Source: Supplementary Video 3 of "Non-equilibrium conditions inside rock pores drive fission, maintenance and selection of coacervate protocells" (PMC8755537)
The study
The authors build a model of a heated, water-filled rock pore containing gas bubbles (a thin chamber between a warm sapphire and a cold back wall) and test how it affects coacervate microdroplets, membrane-free droplets of oppositely charged polymers proposed as early protocells. No living cells are involved.

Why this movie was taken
A heated bubble against a cold wall sets up a small water cycle (evaporation at the warm side, condensation at the cold side, return of water to the liquid), so the interface height can change. Matching experiment in the text: carboxymethyl dextran and PDDA, molar ratio 6:1, 20 mM total polymer, 10 mM Tris pH 8, 4 mM MgCl2; warm side 34 °C, cold side 15 °C. Single-channel fluorescence, shown in grey: 0.1% FITC-labelled carboxymethyl dextran, so brightness reports this polymer. One panel, a 2D projection through the chamber, focused on the cold wall. Gas above and liquid below is inferred; frames carry no structure labels. Scale bar 100 µm. Clock 00:00 to 02:00, probably min:s; 101 frames, about 1.2 s apart if so.

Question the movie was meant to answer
How does coacervate material at and near the gas–water interface behave while the water cycle runs?

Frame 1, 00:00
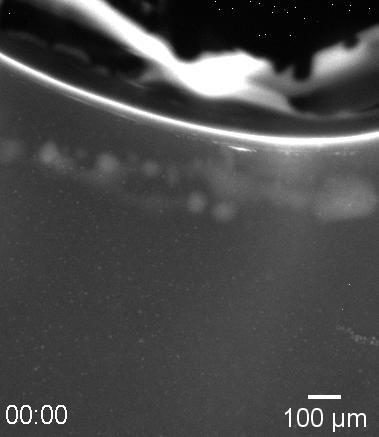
This protocell model has no living parts. Carboxymethyl dextran, a polyanion, and PDDA, a polycation, pair by charge and separate from water into polymer-rich coacervate droplets, in equilibrium with a dilute phase. Without membranes, the droplets can fuse, wet surfaces, and swell or dissolve as water and salt change. In a heated pore, water evaporating near the warm wall should draw liquid toward the contact line, as in a coffee ring, leaving polymer and salt behind; vapour condensing on the cold wall returns nearly pure water. The experiment asks whether this cycle gathers, dries, rewets or remodels coacervate material as the interface moves.

At the start, labelled dextran is already strongly concentrated at the gas–water boundary, as a continuous bright rim with a short streak just beneath it. A thick, irregular, saturated mass lies on the gas side, separated from the rim by a darker band; it is probably polymer-rich material stranded on a wall when the interface stood higher, though one frame cannot show that history. The bulk holds sparse fine specks, probably small droplets, in a diffuse glow consistent with dextran in the dilute phase. Blurred patches below the rim are probably larger coacervate bodies away from the focused cold wall. Flow and fusion cannot yet be judged.

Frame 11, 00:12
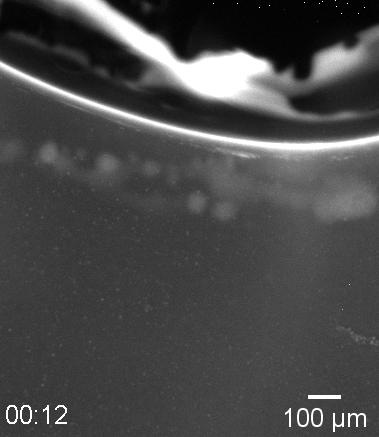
The gas–water interface is receding into the liquid and carrying its dextran-rich rim with it. The boundary advances steadily by roughly 15 µm at its lowest point and nearly 30 µm along the upper flank, so the gas side gains area. Net evaporation could cause this, but bubble expansion or liquid shifting elsewhere in the chamber would look the same.

The rim stays continuous, so its coacervate is probably still fluid and held by the moving meniscus rather than dried onto the wall. The short streak below the rim travels along too, so it belongs to the interfacial layer. The saturated core of the gas-side mass stays put, which supports its being stranded on a wall, but its fainter lower fringe extends by 10–15 µm after the rim. The receding liquid is therefore probably leaving polymer behind, at least near the mass; the dark gap widens clearly only toward the upper flank.

At about 00:12 a faint domed patch appears abruptly in the gas beside the mass, probably a condensed water drop on the cold wall, though an optical reflection is possible. The blurred bodies in the liquid hold position while fine specks change places, so these bodies are probably wall-attached. The advancing rim has not reached them, and no fusion is visible.

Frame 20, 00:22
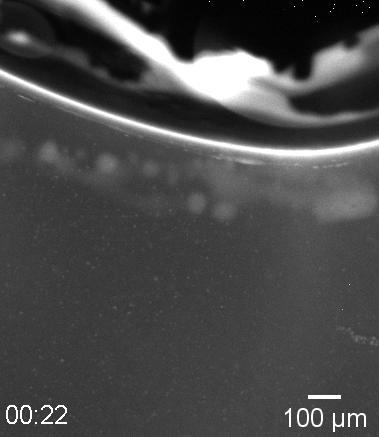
The bubble keeps expanding into the liquid at about 2 µm per second, and polymer is probably still being laid down behind it. The sharp dextran rim moves roughly 20 µm at its lowest point, still unbroken, with fine streaks travelling just beneath it. The core of the gas-side mass stays fixed, but its fainter lower fringe again extends by almost the same distance, so the dark band below it keeps a near-constant width. The fringe is blurred, so it may be coacervate left at the receding contact line on the warm wall, with the dark band as the tilted meniscus between walls.

Near the upper flank, a rounded outline with a bright centre appears abruptly between 00:19 and 00:21. It is probably a condensed water drop touching or merging over polymer residue and rewetting it, though a drop acting as a lens could also brighten the material behind it.

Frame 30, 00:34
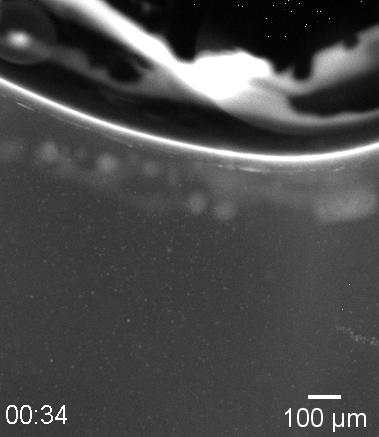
The gas–water interface keeps receding while the rounded drop on the gas side grows, as expected if evaporation and condensation run side by side. The drop's margin expands by about 20 µm toward the rim but only about 5 µm sideways, and its bright centre enlarges in place. Steady growth favours water condensing on the cold wall, although intake of water from the nearby film is possible. The bright centre is probably polymer residue being rewetted.

The dextran-rich rim, unbroken and with its streaks in tow, moves unevenly: about 17 µm at its lowest point, slightly slower than before, but 25–30 µm along the upper flank, faster than before. The lower fringe of the deposit no longer keeps up. It extends only a few µm, up to about 10 µm in places, so the dark band widens and shedding of coacervate at the warm-side contact line is probably weakening. Within the dark gap of that deposit, grey material appears by 00:25 and becomes a small finger from its edge, so part of it is still fluid and being remodelled.

The blurred bodies remain fixed and unreached, and a chain of fine droplets far from the rim also stays put, probably stuck to the cold wall.

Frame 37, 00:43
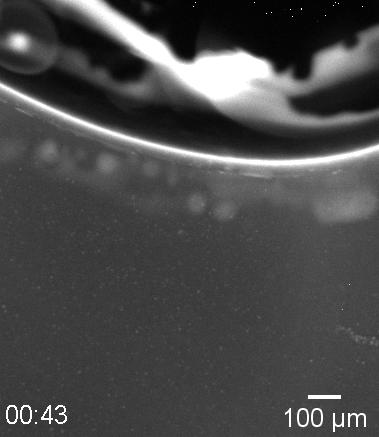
The gas–water interface is still receding, but the polymer deposit behind it is now remodelling more than extending. The dextran-rich rim moves about 13 µm at its lowest point and 18 µm along the upper flank, unbroken and with its streaks in tow. The deposit's lower fringe still hardly follows, so the dark band widens further and shedding at the contact line has nearly stalled.

The small finger in the deposit's gap disappears between 00:36 and 00:37. The gap then rounds off, while its lower edge gathers into a brighter knob and the neighbouring sheet dims. Such quick smoothing suggests fluid coacervate pulled by surface tension, probably helped by local rewetting, although a condensed drop bending the light could contribute.

The drop's outline jumps toward the rim at about 00:38, then changes little. Abrupt spreading or merging with a neighbouring drop fits this better than the steady condensation I favoured earlier. The blurred bodies remain fixed and unreached.

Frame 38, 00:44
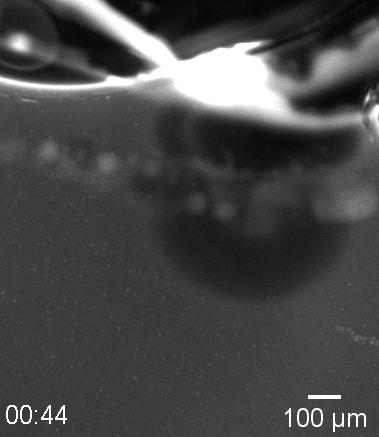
The slow recession reverses abruptly: within one frame interval, about a second, liquid refloods the gas side and rewets the stranded polymer. Below the deposit the dextran-rich rim is gone. The new boundary lies near the old one only at the far end of the upper flank, where it has already risen about 20 µm, then climbs across the saturated mass, roughly 350 µm above its former position there. Condensation alone would be too gradual, so a condensed water drop or film on the cold wall probably merged with the bulk, and surface tension pulled the meniscus back.

A dark, soft-edged lobe about 600 µm wide now reaches some 400 µm into the liquid beyond the old rim. Its darkest part fills the former gas gap beneath the deposit, nearly as dim as the gas was, so that space did not refill with dextran-bearing bulk liquid. Having no bright rim, the lobe is probably dextran-poor condensate injected by the merger, although out-of-focus gas is possible. Faint wisps near the old boundary may be torn rim coacervate. The blurred bodies survive in place, supporting wall attachment. The deposit's saturated area has broadened, probably as coacervate gathers or rewets. A small ringed object beside it may be a trapped bubble.

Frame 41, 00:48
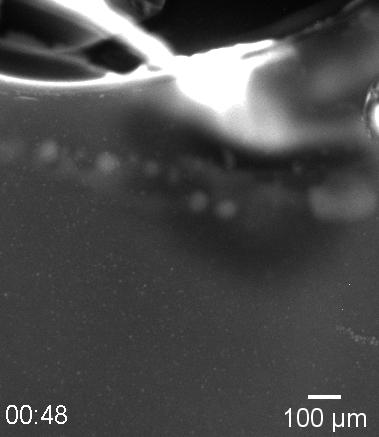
The flood has slowed into mixing: returning water is now dispersing the rewetted coacervate, while the dextran-poor lobe is being erased. The lobe's edge blurs and its interior brightens toward the bulk level over about four seconds. That supports condensate over the out-of-focus gas I allowed for, since gas should keep a boundary.

The stranded mass loses saturation along its lower, drop-free flank, and a smooth, dimmer plume of labelled dextran advances roughly 90 µm into the liquid. Polymer diffusion would probably cover only some 20 µm in that time, so residual flow must be carrying it. The smooth glow suggests swelling or partial dissolution in dilute water, though unresolved droplets are possible. The dark gaps beyond the mass also fill with dextran signal.

Between 00:46 and 00:48 the rounded drop suddenly vanishes, leaving curved strands around dark spaces; it probably merged or spread, a second coalescence. The surviving rim stays nearly still, and the blurred bodies remain attached.

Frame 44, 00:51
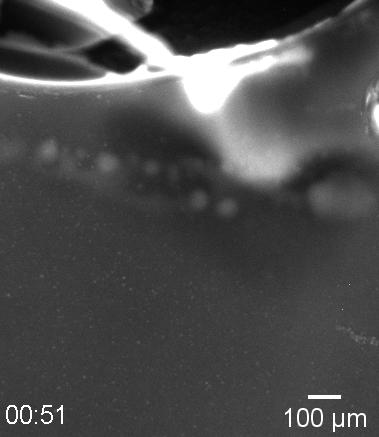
The rewetted deposit is now feeding a sustained outflow of dextran-rich liquid. The plume front travels roughly 100 µm farther from the interface, about 30 µm per second and no slower than before. Flood momentum should fade within about a second in so thin a chamber, so I would replace the residual flow I invoked with a persistent drive: probably dense polymer-rich liquid sinking, or convection descending along the cold wall.

The saturated mass shrinks to a narrow cone while the plume swells into a rounded head linked by a dimmer stem, suggesting that supply from the mass is weakening as coacervate is diluted or dispersed. Dextran-poor liquid is pushed aside around the head, and the lobe fades further. Tiny ringed features hold position as the plume reaches them, so they are probably wall-attached.

A bright strand beside the gas boundary lengthens by nearly 50 µm, probably drawn along by interfacial flow. The blurred bodies remain fixed.

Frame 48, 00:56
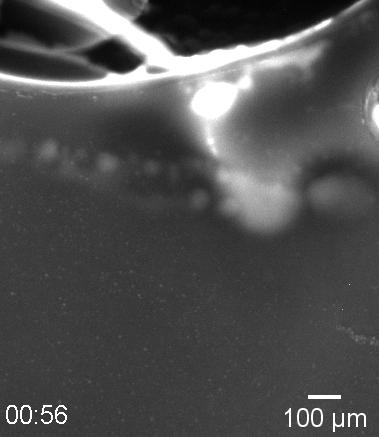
The rewetted coacervate is now detaching from the gas–water interface as a distinct liquid body. Its attachment to the rim thins and parts at about 00:54, and by 00:56 the mass has rounded into a saturated drop roughly 140 by 110 µm. Meanwhile, the descending flow draws its tip into a thread more than 100 µm long, which thins and carries a small bead by 00:56. Rounding and beading show fluid coacervate shaped by surface tension. Dilution therefore explains less of the mass's earlier shrinkage than I suggested; much of it was probably stretching and necking.

The diffuse plume still advances at about 30 µm per second, supporting a persistent drive such as sinking or convection. Its head covers one blurred body and bulges there, so it may be mixing with it or only overlapping in depth. Beside the plume, the largest blurred body shortens from about 200 to 130 µm, leaving a faint tail; it is probably fluid coacervate rounding up, although displaced dextran-poor liquid could dim one end. The side strand also separates from the mass and dims as it lengthens, probably dispersing. Along the adjoining gas boundary, labelled dextran forms a longer, smoother bright rim, so interfacial accumulation is probably resuming.

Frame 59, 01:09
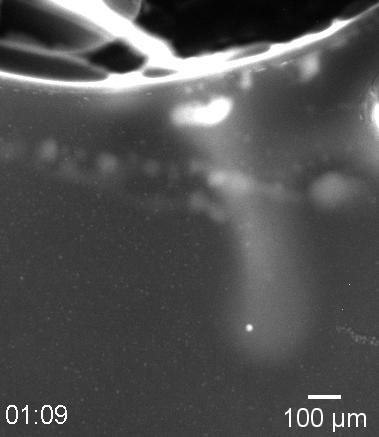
Dextran-rich liquid from the rewetted deposit is now being carried deep into the bulk, while the gas–water interface begins to recede again. The plume front travels nearly 400 µm at a steady 30 µm per second, dimming as its polymer dilutes. The broken thread leaves two compact beads, separate at 00:57, which touch and fuse into one by 01:01, a direct coalescence of coacervate. The fused bead, about 20 µm across, descends at roughly 45 µm per second, approaching the front from behind. It probably rides the plume's faster interior and also sinks as dense coacervate. The blurred body that the plume head covered re-emerges intact, favouring overlap in depth over the mixing I considered, but it lies about 35 µm from its old place and nearly touches its neighbour, so these bodies are not rigidly fixed.

The large drop does not sink away: it spreads sideways into a kidney shape, correcting my picture of a freely rounding body. It is probably wetting a wall. The side strand meanwhile contracts into a blob, as fluid coacervate can.

The dextran-rich rim recedes by roughly 10 µm at its base and 25–30 µm on the upper flank, and a dark pocket opens within it, probably gas separating the moving rim from newly stranded polymer.

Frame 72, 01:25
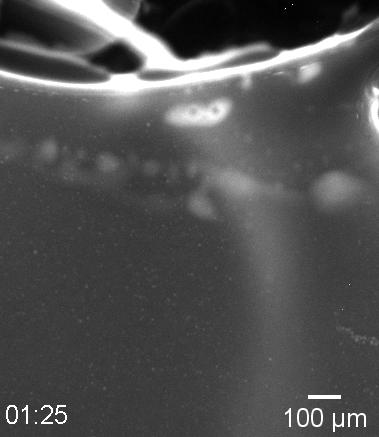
The coacervate drop left from the rewetted deposit is now changing inside. One dark spot becomes visible in it by 01:12 and a second by 01:16; both persist as the dextran-rich body loses saturation and spreads about 20 µm at one end. The first emerges from a saturated area, so it may have formed earlier unseen; the second appears where the signal was already unsaturated and is probably new. They are probably dilute-phase vacuoles: in DNA liquid droplets, polymer-poor inclusions can form when an enzyme cuts the DNA (PMC10275875), and here dilution may be the trigger. Trapped gas or local dewetting could look similar.

The plume front and bead leave the field around 01:16. The bead, still descending at about 45 µm per second, had caught up with the front. A dimmer, narrower column trails behind, so supply is waning. Beneath it, one blurred body dims and smooths, while the two neighbours brought together earlier join and contract into one. Fusion of fluid coacervate is the likeliest reading.

The dextran-rich rim recedes again, roughly 40 µm on the upper flank but only about 10 µm at its base. The dark pocket lengthens, leaving a bright strand of polymer behind: stranding is restarting. At 01:25 a thin arc appears abruptly on the gas side, probably the edge of a condensed drop.

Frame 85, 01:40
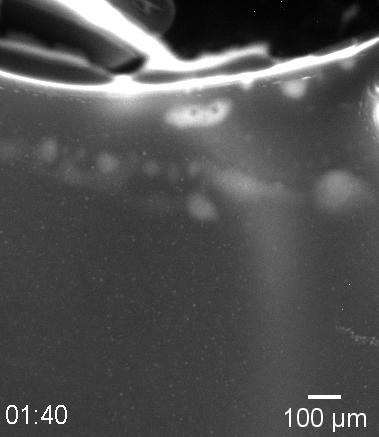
The water cycle is running again: the bubble grows into the liquid, mainly on its upper flank, while condensation probably reloads the gas side. The dextran-rich rim recedes there by 40–60 µm but only a few µm at its base, which may be pinned where it joins the deposit. The newly stranded strand now ends bluntly, and its link to the rim fades.

Between 01:33 and 01:36 a rounded drop in the gas jumps outward by almost 100 µm, and grey material spreads across most of the deposit's black gap. Such sudden steps suggest condensed drops merging and rewetting stranded polymer, as before the earlier flood.

The advancing rim also gathers coacervate. A body ahead of it slides about 65 µm down along the interface while rounding from an elongated shape, so it is mobile and fluid, probably carried by the receding meniscus. A fixed knob is reached and begins joining the rim.

The drop keeps both vacuoles, so they are not closing quickly. The plume fades further as its supply runs out.

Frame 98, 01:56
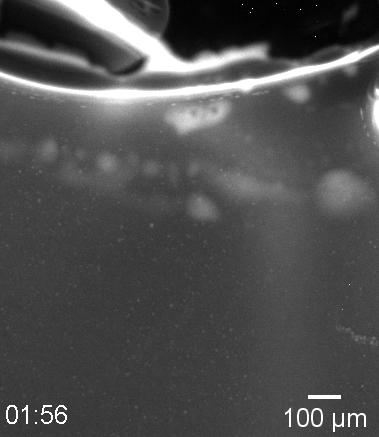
The receding gas–water interface now releases the anchor at its base, so evaporation or bubble growth can move the whole boundary. The bright coacervate bridge between the rim and the old deposit persists until about 01:48, then is largely gone by 01:51. The rim smooths there and shifts roughly 15 µm overall, against 20–25 µm on the upper flank, supporting the pinning I proposed. A fresh dark pocket opens behind that flank beneath a faint film, so polymer is probably still being stranded.

The gathered knob stays on the rim, while the mobile body ahead shifts about 15 µm without merging and looks smaller. Streaks beneath the rim appear progressively nearer its base, probably coacervate droplets carried along the interface.

The detached drop dims, grows a lower lobe and keeps enlarged, blurrier vacuoles, consistent with dilution and slow wetting. Its plume nearly disappears. The rounded gas-side drop draws back nearly 20 µm, so the steady reloading I suggested is not evident; evaporation or drainage could explain this. No second flood occurs.

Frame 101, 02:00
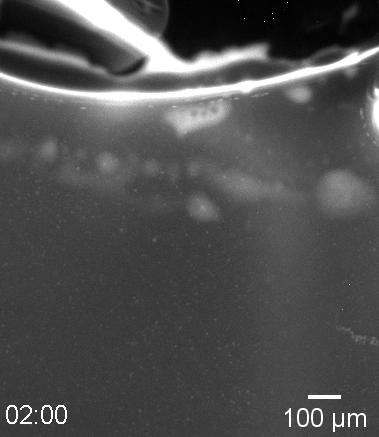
The gas–water interface ends the movie still slowly receding, carrying its dextran-rich rim back toward the coacervate left by the flood. The rim advances roughly 5–8 µm in about four seconds, close to the pre-flood pace, and remains continuous with its droplet streaks just ahead of it. On the upper flank, a faint arched film now encloses a clearer dark pocket and meets the rim at both ends. Polymer is therefore probably still being stranded as the meniscus withdraws.

The detached drop keeps its two dark spots near the edge facing the rim, and a fainter third appears between them in the last two seconds. A new vacuole or division of an old one would fit continuing internal phase separation, but so faint and brief a spot cannot yet be counted as lasting, and trapped gas remains possible. The mobile body and attached bodies barely move, and the rim has not yet merged with the drop. One full cycle of stranding, rewetting and renewed stranding is thus visible; a second flood is not.

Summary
Carboxymethyl dextran and PDDA form fluid, membrane-free coacervate, which a gas bubble in a heated chamber gathers, strands and rewets. From 00:00 to 00:43, the gas–water interface receded into the liquid at about 1.5–2 µm per second, carrying a continuous dextran-rich rim. The deposit on the gas side extended behind it until about 00:22, then hardly at all. Drops there, probably condensate, appeared abruptly at about 00:12 and 00:20, and the second grew. At 00:44, liquid reflooded part of the gas side within about a second, probably because condensate merged with the bulk. A dextran-poor lobe filled the former gas gap, entered the liquid and faded over several seconds.

The rewetted deposit then released a dextran-rich plume, moving at about 30 µm per second until it left the field around 01:16; sinking or convection probably drove it. A coacervate body detached at about 00:54 and spread, its thread broke into beads, two of which fused by 01:01, and dark internal spots became visible from 01:12. Meanwhile, the interface resumed its recession and polymer was stranded again. By 02:00, the plume had nearly vanished and no second flood had occurred.

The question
While the interface moves, coacervate concentrates in a fluid rim, remains partly stranded in the gas, and is rewetted, detached, fused and dispersed when liquid returns. The movie answers the question partly. Accumulation and interface movement are clear at 00:00 and 00:34, rewetting and outflow at 00:51, fusion between 00:57 and 01:01, and the detached body and renewed stranding at 01:25 and 02:00. The movie shows one flood followed by renewed recession, not repeated cycles. Evaporation and condensation are inferred, since neither vapour nor temperature is visible and bubble expansion could also move the interface. Fluorescence follows dextran only, so drying, PDDA content and changes in coacervate composition remain unknown.

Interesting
Two dark spots become visible in the detached body, at 01:12 and 01:16, and last to the end; a faint third shows only in the final two seconds. They could be vacuoles formed as dilution drives internal phase separation. I am moderately unsure; saturation may have hidden the first one earlier, and trapped gas or dewetting could look alike. Confocal sectioning with labelled PDDA and a water-phase dye, plus sudden dilution without gas, would test this.

Two neighbouring blurred bodies, separate at 00:51, become one by 01:25 after the plume passes and one of them shifts about 35 µm. A larger elongated body nearby shortens mostly between 00:51 and 00:56 and then rounds. Plume flow or altered salt and polymer could have triggered fusion and relaxation. Fusion is likely but its cause is uncertain, and overlap in depth is possible. Three-dimensional imaging under separately imposed flow and dilution would distinguish these.

The knob and deposit bridge behave differently: the knob joins the rim by 01:56, whereas the bridge breaks between 01:48 and 01:51. Local wetting or drying could decide which coacervate is collected or abandoned. I am fairly sure of the events, not the cause; varying wall chemistry and measuring local viscosity by photobleaching would test it.

